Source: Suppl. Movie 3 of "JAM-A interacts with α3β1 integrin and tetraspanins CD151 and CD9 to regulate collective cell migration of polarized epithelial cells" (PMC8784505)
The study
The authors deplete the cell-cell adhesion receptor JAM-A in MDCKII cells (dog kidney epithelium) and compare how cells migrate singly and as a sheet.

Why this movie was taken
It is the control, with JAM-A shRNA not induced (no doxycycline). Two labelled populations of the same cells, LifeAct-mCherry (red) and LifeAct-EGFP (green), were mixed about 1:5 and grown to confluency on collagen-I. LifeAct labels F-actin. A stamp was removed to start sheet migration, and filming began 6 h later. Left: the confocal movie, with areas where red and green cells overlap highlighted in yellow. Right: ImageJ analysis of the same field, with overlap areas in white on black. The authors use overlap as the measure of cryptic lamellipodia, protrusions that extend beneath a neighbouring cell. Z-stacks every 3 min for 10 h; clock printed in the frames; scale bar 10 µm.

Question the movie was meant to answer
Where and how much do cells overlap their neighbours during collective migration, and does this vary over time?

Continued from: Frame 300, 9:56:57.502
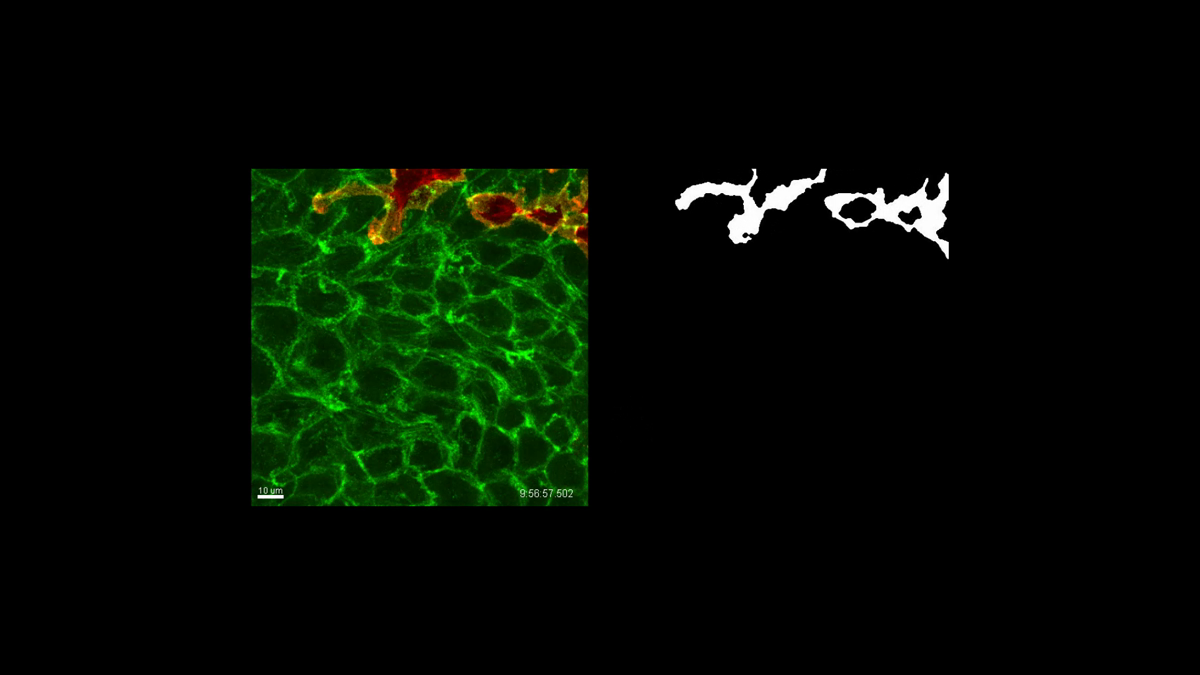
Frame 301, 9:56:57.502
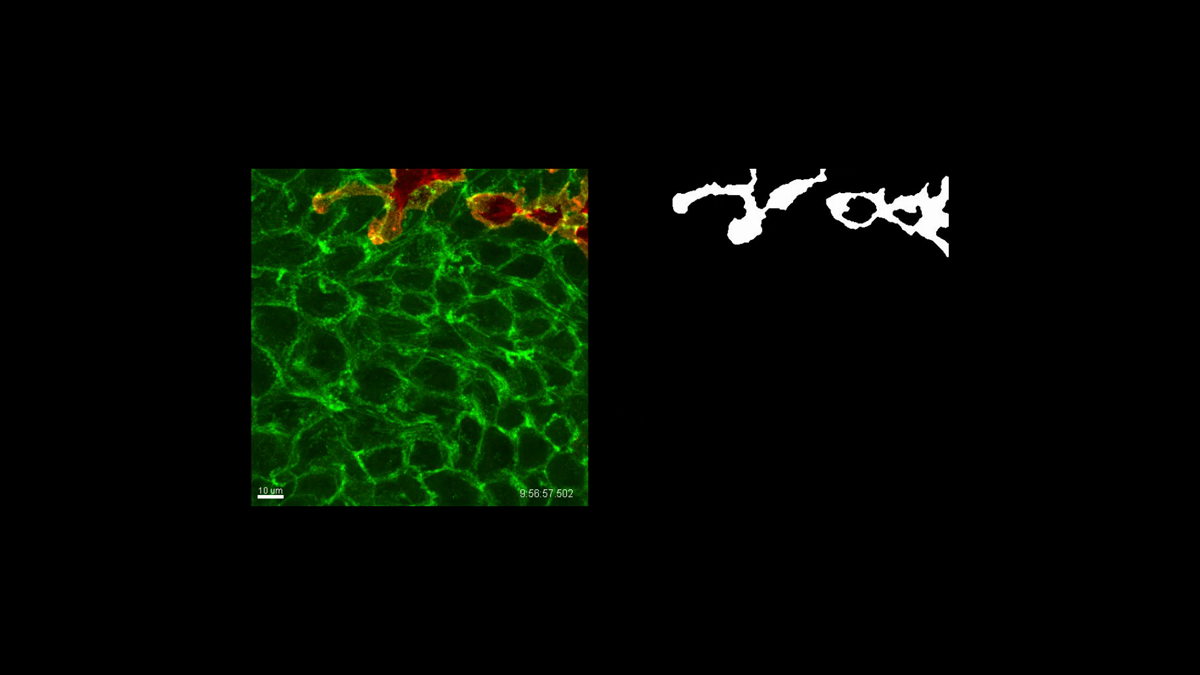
The cells give no evidence of new behaviour here: the LifeAct image and its clock are the same in both frames, so no biological time has passed. Only the overlap mask changes. It fills a small gap near the end of the rearmost cell's lower process and shifts that cell's leading tip by about 1 µm, bringing it into step with the LifeAct image. The mask had been one 3-minute step late, so neither change should be read as fresh protrusion or membrane filling.

The same lag recurs in single frames through three earlier stretches, about 0:03 to 1:39, 3:21 to 4:57 and 6:39 to 8:15; elsewhere the mask and the cells are in step. Where I matched actin brightening to overlap in such a frame, their order could be off by 3 minutes. The 18 to 21 minute actin rhythm, timed from LifeAct-mCherry itself, is unaffected, as are protrusion and tail-release cycles followed over longer intervals in the cells.

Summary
These MDCKII cells migrate as a continuous sheet at about 12 µm per hour, yet each scored mCherry cell crawls on its own cycle within it. It pushes an actin-rich process into territory it shares with EGFP neighbours, moves its body after it, then releases a tail. In other MDCK sheets, follower cells extend cryptic lamellipodia and Rac1 activity is biased toward their fronts (PMC12377714); here the molecules are inferred.

Every scored cell was already overlapped at 0:00. The lower cell redirected its fronts repeatedly, released tails near 2:30 and 4:15, and moved into its earlier overlap after 5:12. The large cell showed LifeAct-mCherry pulses about every 18 to 21 minutes, clearest from 2:42 to 4:21, while its first tail held, slid and thinned away by 3:24 and a separate rear-directed process grew from another corner by 4:12. The small cell bridged to the lower cell by 5:06, lost the bridge by 6:12, was overlapped at its rear by an EGFP-rich fan, probably a neighbour's, and built an opposite front by 7:24. The cell farthest behind the margin protruded repeatedly, turned by 8:39, and had two fronts by 9:57. Throughout, EGFP cells stayed closely packed.

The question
Partly answered. Cells overlap neighbours around nearly their whole perimeter, usually as a rim of roughly 2 to 5 µm, with lobes near 10 µm and, late on, an arm about 30 µm long (0:00, 2:12, 9:57). During the first four hours overlap covered about 50 to 74% of the lower and small cells and, up to 2:33, about 35 to 51% of the large cell. Broad overlap occurs at fronts, flanks and rears, including well behind the margin. It clearly varies: lobes grow, move or collapse within 3 to 20 minutes, without synchrony between cells. Total overlap has no readable trend, because few cells are scored, cells enter and leave, and the mask overfills some regions and loses others when their actin dims. Projection hides which cell lies beneath. Tails count too, and so do EGFP neighbours protruding into a scored cell (1:21, 6:15 to 7:09, 8:21 to 8:30), so overlap is not a measure of the mCherry cell's own lamellipodia alone. This control alone says nothing about JAM-A's effect.

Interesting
First, the large cell's LifeAct-mCherry rings recur at its lower flank and alternate with actin deeper inside. The flank lobe persists and creeps outward between pulses even when its scored overlap fragments, so actin assembly pulses more than the protrusion does. Some pulses clearly start at the flank (3:36 to 3:48), but the direction of travel is unresolved at 3-minute steps for others. This could be an excitable actin wave, circular ruffling or macropinocytosis; in fibroblasts circular dorsal ruffles recur faster, typically every 5 to 6 minutes (PMC4289068). Confidence in recurrence is moderate, low for mechanism: it is one cell, with extra rings. Faster imaging with dextran uptake and PI3K or Arp2/3 inhibition would test it.

Second, overlap becomes mCherry-only interior as the lower and small cells advance (5:12 to 5:24), so cryptic protrusions may claim ground before neighbours yield it. Confidence is moderate; projection could mislead. Side-view stacks with a basal membrane marker, plus local photoactivation of Rac inhibition, would show whether the protrusion is required.

Third, the large cell's tail aligns with a neighbouring EGFP actin cable, holds until about 1:51, slides along it to about 3:12, and thins to a faint strand as the cable fades (3:12 to 3:24). Tension may pass between cells and guide rear release. Confidence is low to moderate. Laser-cutting the cable and imaging E-cadherin, vinculin and paxillin would separate junctional from matrix attachment.

